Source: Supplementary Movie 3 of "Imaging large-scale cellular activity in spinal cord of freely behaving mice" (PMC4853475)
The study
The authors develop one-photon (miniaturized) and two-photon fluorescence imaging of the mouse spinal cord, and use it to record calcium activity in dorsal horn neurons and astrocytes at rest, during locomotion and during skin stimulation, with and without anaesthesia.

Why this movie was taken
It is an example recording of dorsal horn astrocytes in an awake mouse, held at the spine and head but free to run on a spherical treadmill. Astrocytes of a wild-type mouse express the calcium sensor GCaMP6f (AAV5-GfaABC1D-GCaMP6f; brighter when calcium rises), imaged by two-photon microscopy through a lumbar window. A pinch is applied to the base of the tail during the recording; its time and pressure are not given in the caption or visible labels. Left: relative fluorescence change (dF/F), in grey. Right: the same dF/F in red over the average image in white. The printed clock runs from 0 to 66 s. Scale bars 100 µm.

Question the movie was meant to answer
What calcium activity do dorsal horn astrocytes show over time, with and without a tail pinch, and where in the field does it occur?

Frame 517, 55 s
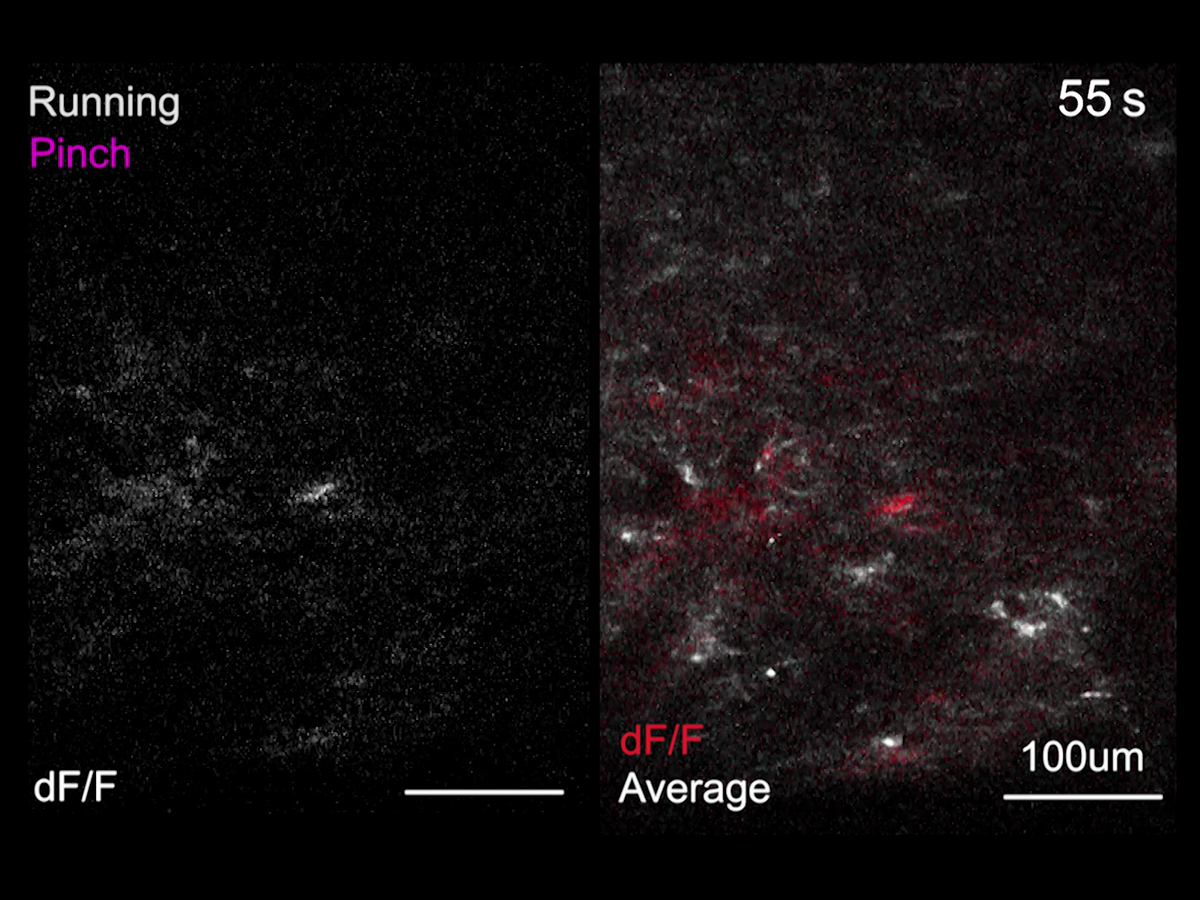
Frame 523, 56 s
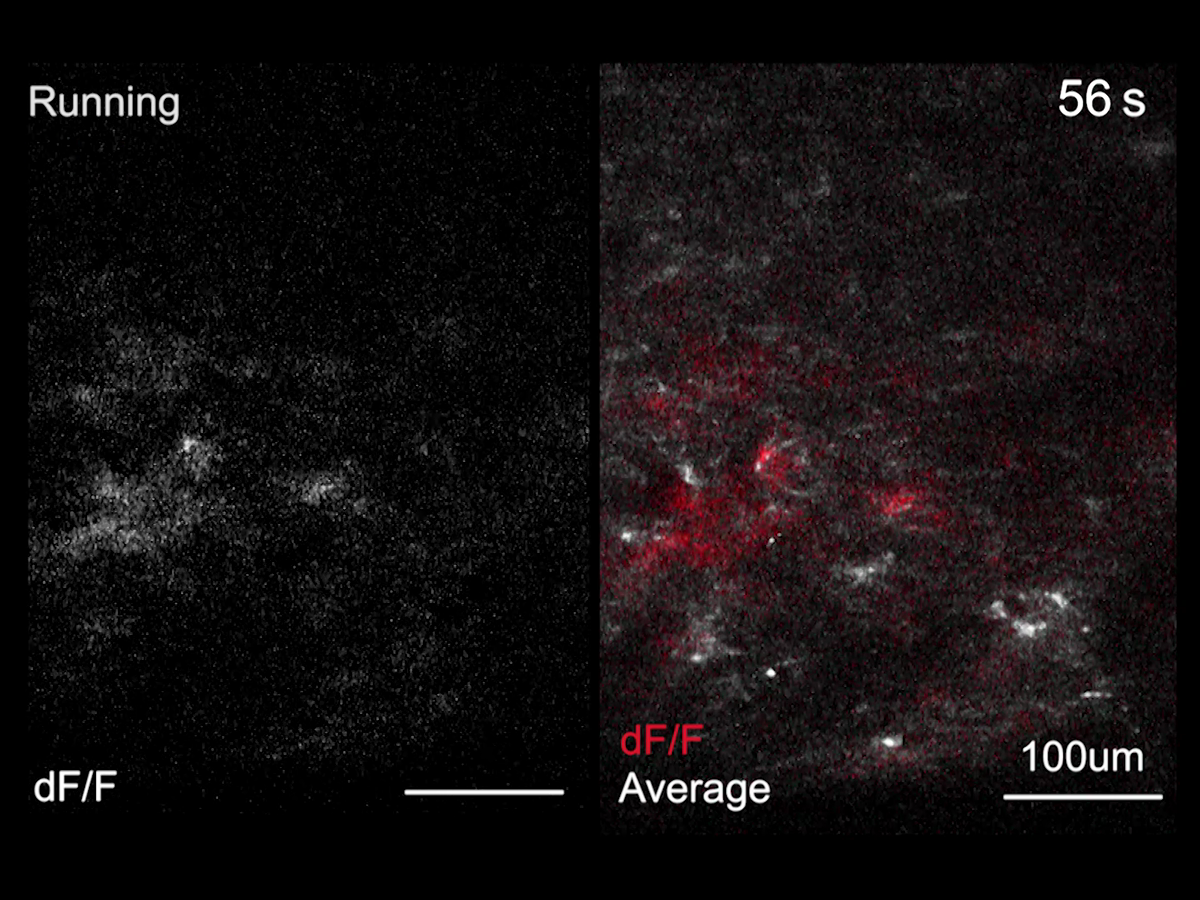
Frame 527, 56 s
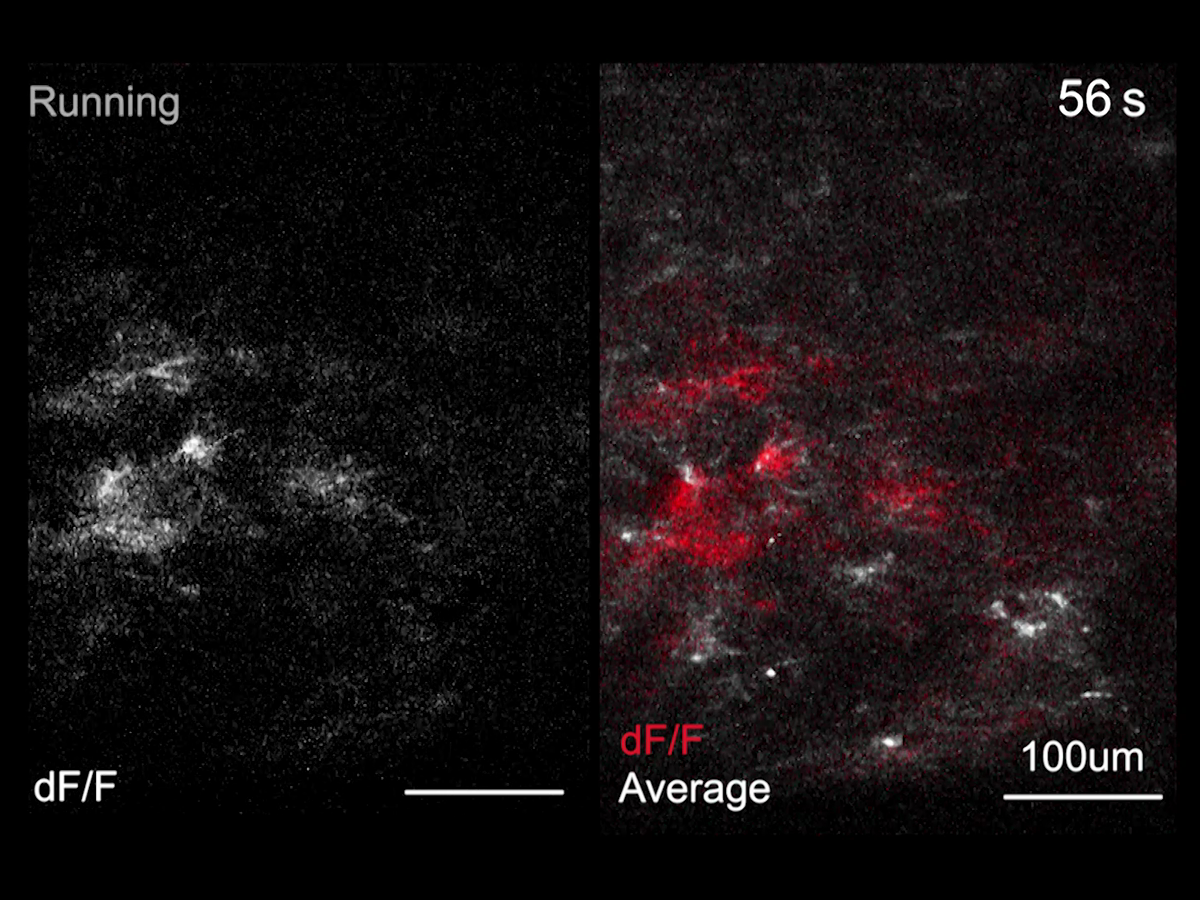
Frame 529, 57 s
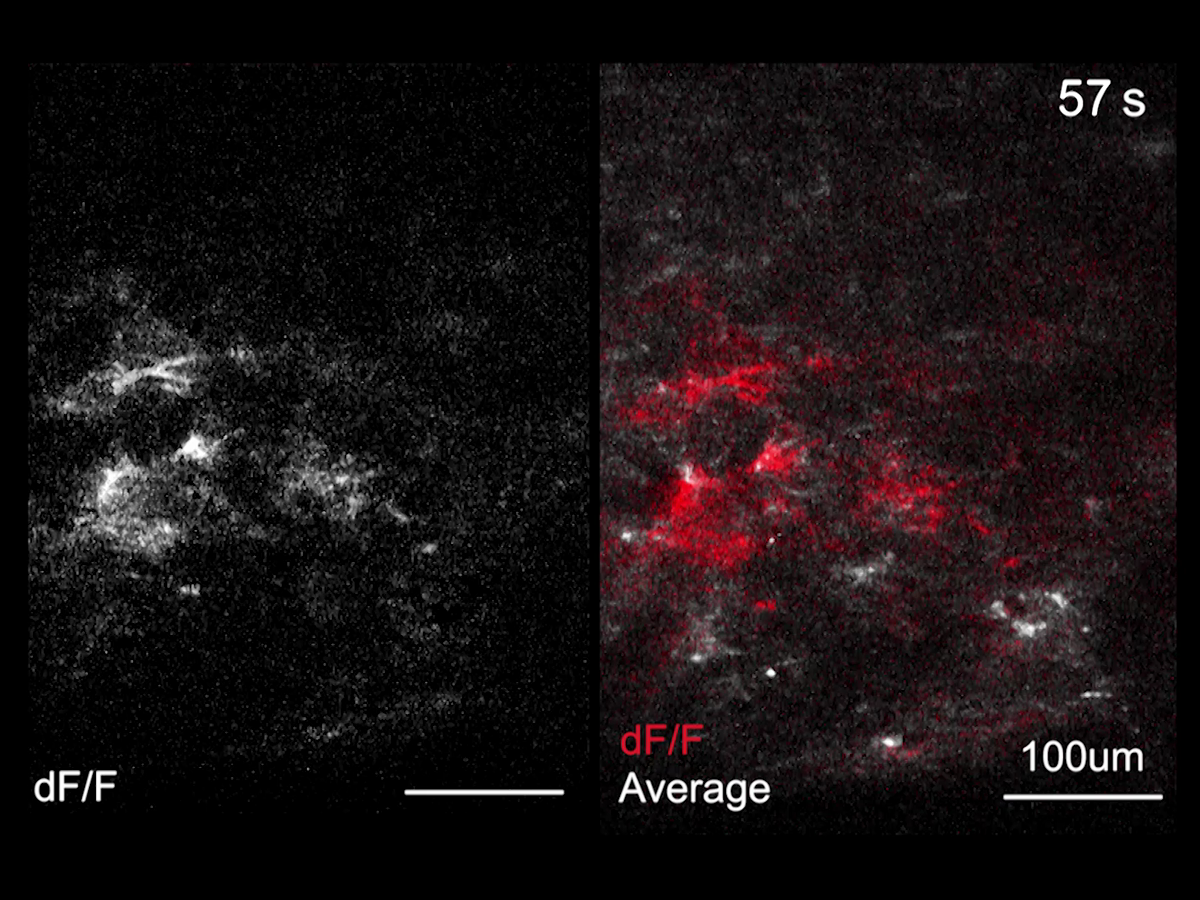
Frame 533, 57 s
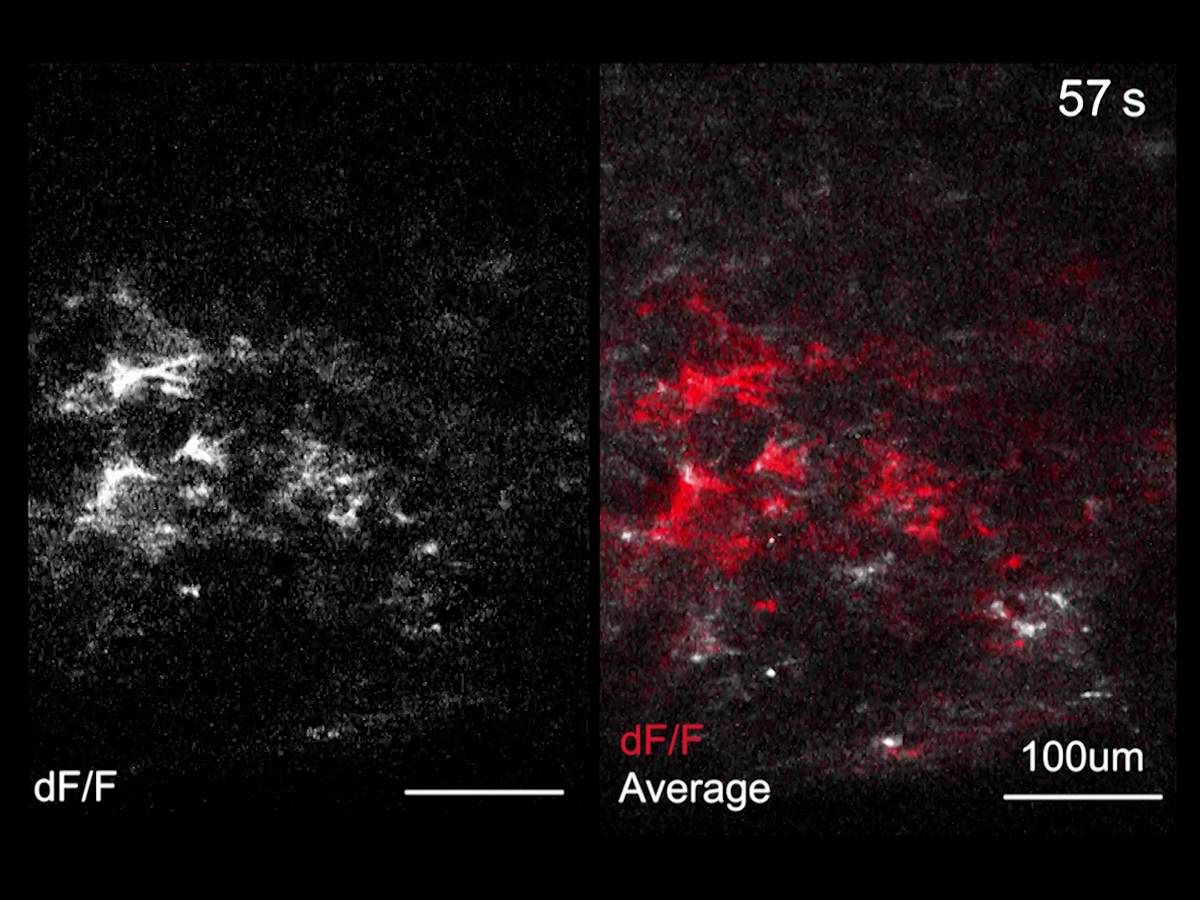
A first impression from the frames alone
One regional calcium rise follows the combined pinch and run, and grows most after the labels end. Seen: diffuse signal appears at about 55 s, during the pinch label. Its steepest growth (frames 523-537) coincides with the pinch label disappearing and the running label fading, and it is widest at about 58 s. The earlier labelled run evoked nothing regional. Established: Gq-driven store release lags its input by seconds, so a delayed response to pinch onset is the simplest reading. Inference: release of the pinch, or stopping, could add a second drive, because the acceleration falls at that moment. A single onset delay cannot separate these.

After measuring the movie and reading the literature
Hard pinch triggers delayed spinal astrocyte calcium response
In this one recording, star-shaped support cells in a mouse's spinal cord light up together about four to five seconds after a hard tail pinch begins, mostly just after it ends, and the source paper's 62 such events show that the delay follows the start of the pinch rather than its release or the end of the run.

One pinch cannot say whether its start, its strength or its end drives a response, and that limit comes first. The movie holds one pinch, one run without a pinch, and one regional event.

When the mouse's tail is pinched, dorsal horn astrocytes in the middle of the field brighten together, but late. The pinch label lasts from 51.1 to 55.6 s and its run from 49.6 to 56.2 s. The left neuropil is clearly above rest at about 55.2 s; the field peaks at 57.5 s. Of 416 responding sites, 82 cross threshold before the pinch label ends and 334 after. The earlier run left 0.9% of the field responding, against 0.6% at rest and 52% in the event. So the first reader's observation holds, though the top is mostly rather than wholly spared.

The growth does speed up after release: the left slope doubles, even after subtracting the top of the field, which dims and recovers with the run. This counts towards an offset drive. But 36 of 67 already active sites do not speed up, and 156 sites join later still, so much of the acceleration is recruitment. Display timing is good only to about 0.4 s.

The paper supplies what the movie lacks. Figure 6a plots this recording: pressure ramped up and was highest just before release, so strongest stimulus and release nearly coincide. Across 62 events the latency from pinch onset was 3.75 s, with no correlation with pinch or running offset. Some events, roughly a third by eye, precede release, so release is not required; yet the offset histogram is tallest near zero, as pinches of a few seconds would give anyway (inference). Weaker pinches evoked similar running but few events. Running alone shows a small, non-zero bar, which the text treats as no large-scale response.

Later work from the same group repeats the delay, 3.3 s. In anaesthetised mice, formalin responses of these astrocytes depend on descending noradrenergic input and alpha1A receptors. That route is a reasonable guess for this pinch, but no mechanism, including store release, was tested here. Neurons in Movie 1 follow the pinch label closely, under anaesthesia and with another microscope.

No other movie shows astrocytes, so repetition in pixels is untestable. The event is real, a delayed response to a strong pinch is the best reading, a second drive from release or stopping is unsupported though not excluded, and the paper already plots and analyses the event. Only the slope change in this single example goes unremarked.

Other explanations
1) Added drive from pinch release. For: slope doubles at frames 523-527; 178 sites cross at 523-529; 31 of 67 early sites speed up. Against: 36 of 67 do not; 156 sites cross later still; pressure peaks just before release; no offset correlation in 62 events, some of which precede release. About 6% as a material contributor; untestable in one trial.
2) Running or stopping. For: run 2 ends at 56.2 s, mid-rise; Fig. 6c shows a small non-zero running bar, about 1-2% event frequency and about 17% full-field signal by eye; Fig. 6g has a peak near 2 s after run onset; deeper, likely premotor, astrocytes respond to runs in later work. Against: run 1 evoked nothing regional; low and medium pinches gave similar running but few events. About 4% as the main driver.
3) Motion or focus. For: the top dims and recovers with run 2; the paper finds two-photon displacement during running, mainly rostro-caudal, axial typically up to 5 µm. Against: 23-56 SD, structured, outlasts the run by about 3 s, absent in run 1. About 1% as the whole; probably a small part of the raw slope.
4) Delay counted from the high pressure rather than first contact: 400 g is passed about 1.8 s after onset by eye. A refinement of the best explanation, not separable here.
Probabilities for 1-3 and residual unknowns (about 2%) make up the remainder.

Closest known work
Nearest: PMC4853475 (source, opened): same recording and same delayed event, with onset and offset latencies for 62 events. Left as new: only the frame-by-frame slope change after release, one event, no mechanism.
PMC10030868 (passages opened, same group, 2023): noxious tail pinch, astrocyte latency 3.34 s, duration 2.79 s; differs in finding run-evoked astrocyte activity in deeper, likely premotor, regions.
PMC8108464 (opened, 2021): formalin-evoked dorsal horn astrocyte calcium depends on descending locus coeruleus noradrenergic neurons and alpha1A receptors; differs in anaesthesia, chemical stimulus, minutes-long scale.
PMC12971058 (passages opened, 2026): locus coeruleus to Hes5 astrocytes in stress-induced hypersensitivity; no pinch timing in passages read.
PMC3468146 (passages opened, 2012): electrical hind paw stimulation raises astrocyte calcium under anaesthesia; no offset test in passages read.
One search for responses to stimulus offset gave no match.

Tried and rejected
Travelling wave: a plane fit to half-rise times explains 10% of variance, so no single front is supported. Uniform boost of active sites at release: only 31 of 67 early sites speed up. Saturation, duplicate frames and lateral shift do not explain the rise (the shift test is weak). Subtracting the top of the field does not remove the acceleration. Other movies as replicates: wrong cell type. Literature for an offset response: none found in one search.

